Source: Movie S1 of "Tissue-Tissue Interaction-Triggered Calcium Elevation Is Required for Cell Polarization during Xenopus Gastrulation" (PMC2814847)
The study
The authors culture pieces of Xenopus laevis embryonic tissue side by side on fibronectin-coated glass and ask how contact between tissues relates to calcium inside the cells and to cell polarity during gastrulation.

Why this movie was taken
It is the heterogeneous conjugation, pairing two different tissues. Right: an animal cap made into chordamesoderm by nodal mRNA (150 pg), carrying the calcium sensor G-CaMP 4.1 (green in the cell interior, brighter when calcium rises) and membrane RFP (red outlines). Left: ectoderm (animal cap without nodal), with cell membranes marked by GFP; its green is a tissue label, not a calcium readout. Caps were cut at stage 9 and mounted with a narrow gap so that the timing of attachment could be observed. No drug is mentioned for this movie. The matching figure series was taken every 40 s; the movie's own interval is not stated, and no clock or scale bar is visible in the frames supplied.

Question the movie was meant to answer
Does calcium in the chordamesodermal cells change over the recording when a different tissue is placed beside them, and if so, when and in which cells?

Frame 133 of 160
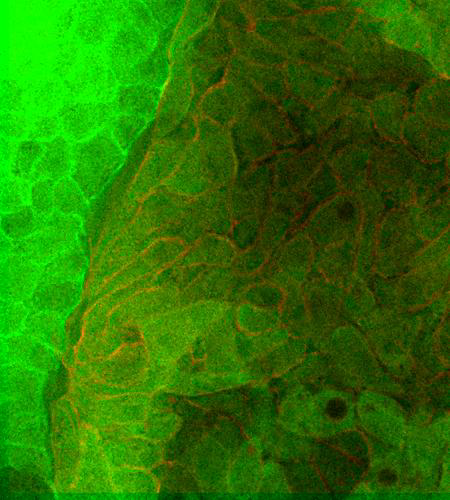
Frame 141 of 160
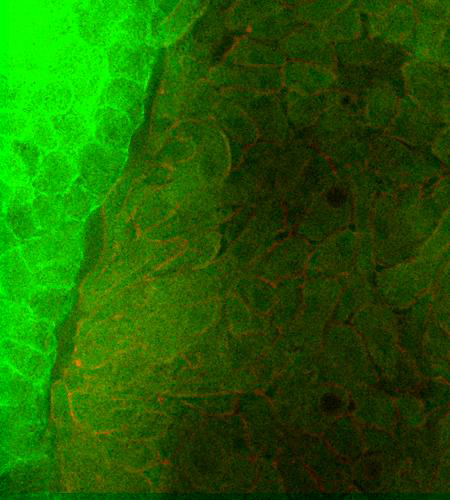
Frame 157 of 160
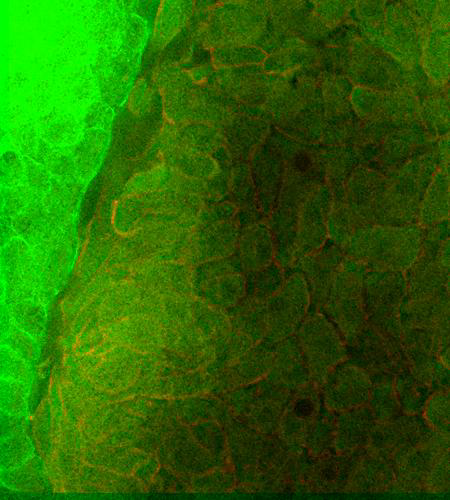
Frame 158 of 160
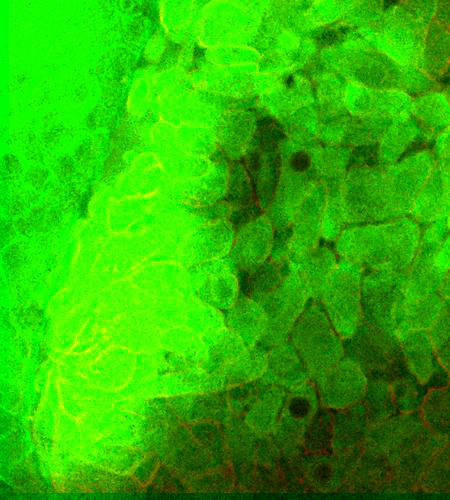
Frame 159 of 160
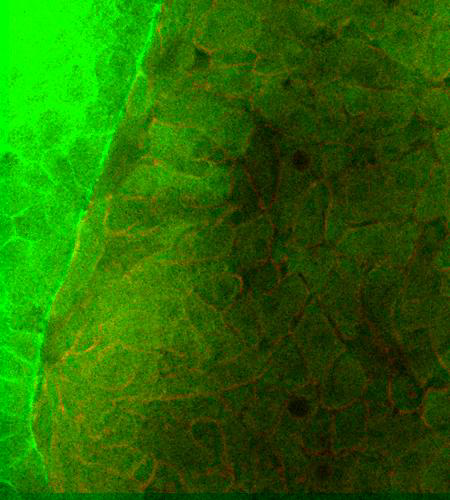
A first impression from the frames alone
A nearly tissue-wide calcium pulse follows the longest near-silent interval of the late movie. After the pulse at 133-134, only a small remnant and one single-cell flash (150) are seen for over 20 frames. At 158 G-CaMP then rises within one frame in front and deep cells alike, and is almost gone at 159. Earlier pulses were local or regional, so the tissue seems to have switched from patchy recruitment to near-global recruitment. Inference: coupling or excitability built up during the quiet interval, through refilled stores, accumulated stretch, stronger junctional coupling or a diffusing signal. An external knock is a real alternative. The front is saturated, so amplitudes there cannot be compared.

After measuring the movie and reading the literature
One calcium flash filled almost the whole tissue
Late in the recording nearly all visible future-notochord cells flashed with calcium in a single frame while the tissue jerked toward its neighbour, but the length of quiet before a flash did not predict its size in this one movie.

The chordamesoderm in this movie usually signals in patches: single cells or groups light up for one or two frames. At frame 158, and in no other of 17 events, nearly the whole visible sheet lights up, front and deep. Most deep cells rise 2.2-3.1-fold and are back to baseline in the next frame. The area is about 3.5 times that of the next largest event. The lower right and the top right corner respond weakly.

It is not mainly an imaging jump. The neighbouring ectoderm, with a GFP label and no calcium sensor, rises only 16-20% where unsaturated, and most near the boundary. Membrane red stays within its ordinary jitter. The tissue does not shift rigidly.

The first reader's inference, that a long silence charged the tissue for a bigger pulse, is not supported. Quiet time and event size are uncorrelated over 13-16 intervals at three size cuts. The silence is only two or three frames longer than that before the ordinary flash at 123, and is not the longest if the small flash at 150 counts. A large front-wide flash at frame 9 came before contact. There is one outlier, not a demonstrated switch. None of five other movies shows a similar event (largest frames about 6-35%), but none is a replicate of this tissue pair.

The one-frame rise does not show simultaneity. The paper says G-CaMP signals last 10-20 s. Figure 1A's clock matched to the movie gives about one minute per frame, so a spreading wave could cross unseen.

The step into 158 is also the largest of 100 measured: the sheet moves toward the ectoderm by nearly twice the usual amount, then pauses. Unusual movement into the pulse was found in 3 of 4 large events by red tracking and 2 of 4 by green; it failed at 123, and clear reversal was seen only after 134. This is displacement. Contraction, slip and their order relative to calcium are untested, and uniform shrinkage was not shown.

I favour an extreme spontaneous multicellular wave (about 55%), with an outside disturbance near the end of recording as the main rival (about 25%). The paper reports local flashes, propagating waves and larger late waves in the DMZ, but its figure from this movie ends at 75 minutes and does not show the 158 event. Local-to-global calcium activity is known from fly discs. This is one event in one explant. A test needs seconds-scale imaging, several explants and markers on the glass.

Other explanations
1) Recovery or build-up of excitability in the quiet period (about 10%). For: the largest event follows the longest gap at two of three size cuts. Against: no interval-size relation over 15, 16 and 13 intervals (Spearman -0.14, 0.32, -0.01; without 158: -0.27, 0.17, -0.28; all p>0.2) and no growth with time (p 0.20-0.59). n is small, so a weak effect is not excluded.
2) An outside mechanical or chemical disturbance of the dish giving a real response (about 25%). For: largest tissue jump of the record, unique breadth, two frames before the end, 0 of 5 other movies alike. Against: the shift is non-rigid (deep tissue -1.7,-4.1; upper front +1.5,-2.4; ectoderm +0.9,+0.4 px), and some smaller pulses also carry local motion. Not excluded: no fixed marker on the glass.
3) Detector, laser or display jump as the main cause (under 3%). Against: ectoderm and red barely change while deep cells rise 2-3x.
4) Uneven frame timing as the main cause of the movement (about 5%). For: a near doubled step, then near zero, with net shift 157->160 (-1.7,-3.4) near the usual three-frame shift (-1.2,-3.7 to -0.8,-5.0). Against: changed direction at the upper front and in ectoderm. It would not explain the calcium.
5) Rising coupling (gap junctions) or a diffusing signal such as ATP via P2Y11: compatible with several of these, not tested.

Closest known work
PMC2814847 (source, opened) is the nearest: same movie, same kind of flashes and waves, larger waves later in the DMZ. Left as new: one near-global event after its figure ends, and tissue displacement with some pulses.
PMC5317010 (passages opened): fly wing discs show local spikes and tissue-crossing waves, and a uniform disc-wide rise when agonist is added; same local-to-global range, different animal, agonist driven.
PMC8601605 (passages opened): fly disc model and experiments in which agonist strength and gap junctions set the change from local to global activity; not tied to a quiet interval.
PMC12516192 (abstract; the passage returned in a check was only its reference list): extracellular ATP and P2Y2 drive transient supracellular contraction in Xenopus epithelia; different tissue.
PMC6560504 (abstract only): calcium-induced contraction and two-way feedback in embryonic epithelium, so pulse-linked contraction is a known idea.
Earlier dorsal gastrula waves (the paper's reference 9) were not found by my search and were not read; they may already report waves of this size or with contraction.

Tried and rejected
Gain or laser jump: rejected as main cause by ectoderm and red. Duplicate frames: none. Interval-size relation: three size cuts, with and without 158, none found; thresholds, especially early, also admit motion and edge false positives. My first chordamesoderm mask included ectoderm, so its area fractions are not used. Whole-field shrinkage: -0.89% at 157->158 against 1st-99th percentiles -0.92 to 1.09, so not shown. The first motion script failed. Motion controls against the reading: at 123 the step in is below its null 95th percentile in all three channels (raw red 2.0 against 2.24), though the step out exceeds it; at 133 the green step in is 1.0 against 1.41, though its step out (3.0) exceeds it; at 158 the red step out is 1.0, inside its null. At 68 the excess was weak (active 2.87, inactive 2.03 px) and was not in the control. At 158 inactive blocks, mostly over ectoderm or margins, also shifted (2.2 against 2.96 px), so locality cannot be judged there. Motion was not tested for events before frame 60.

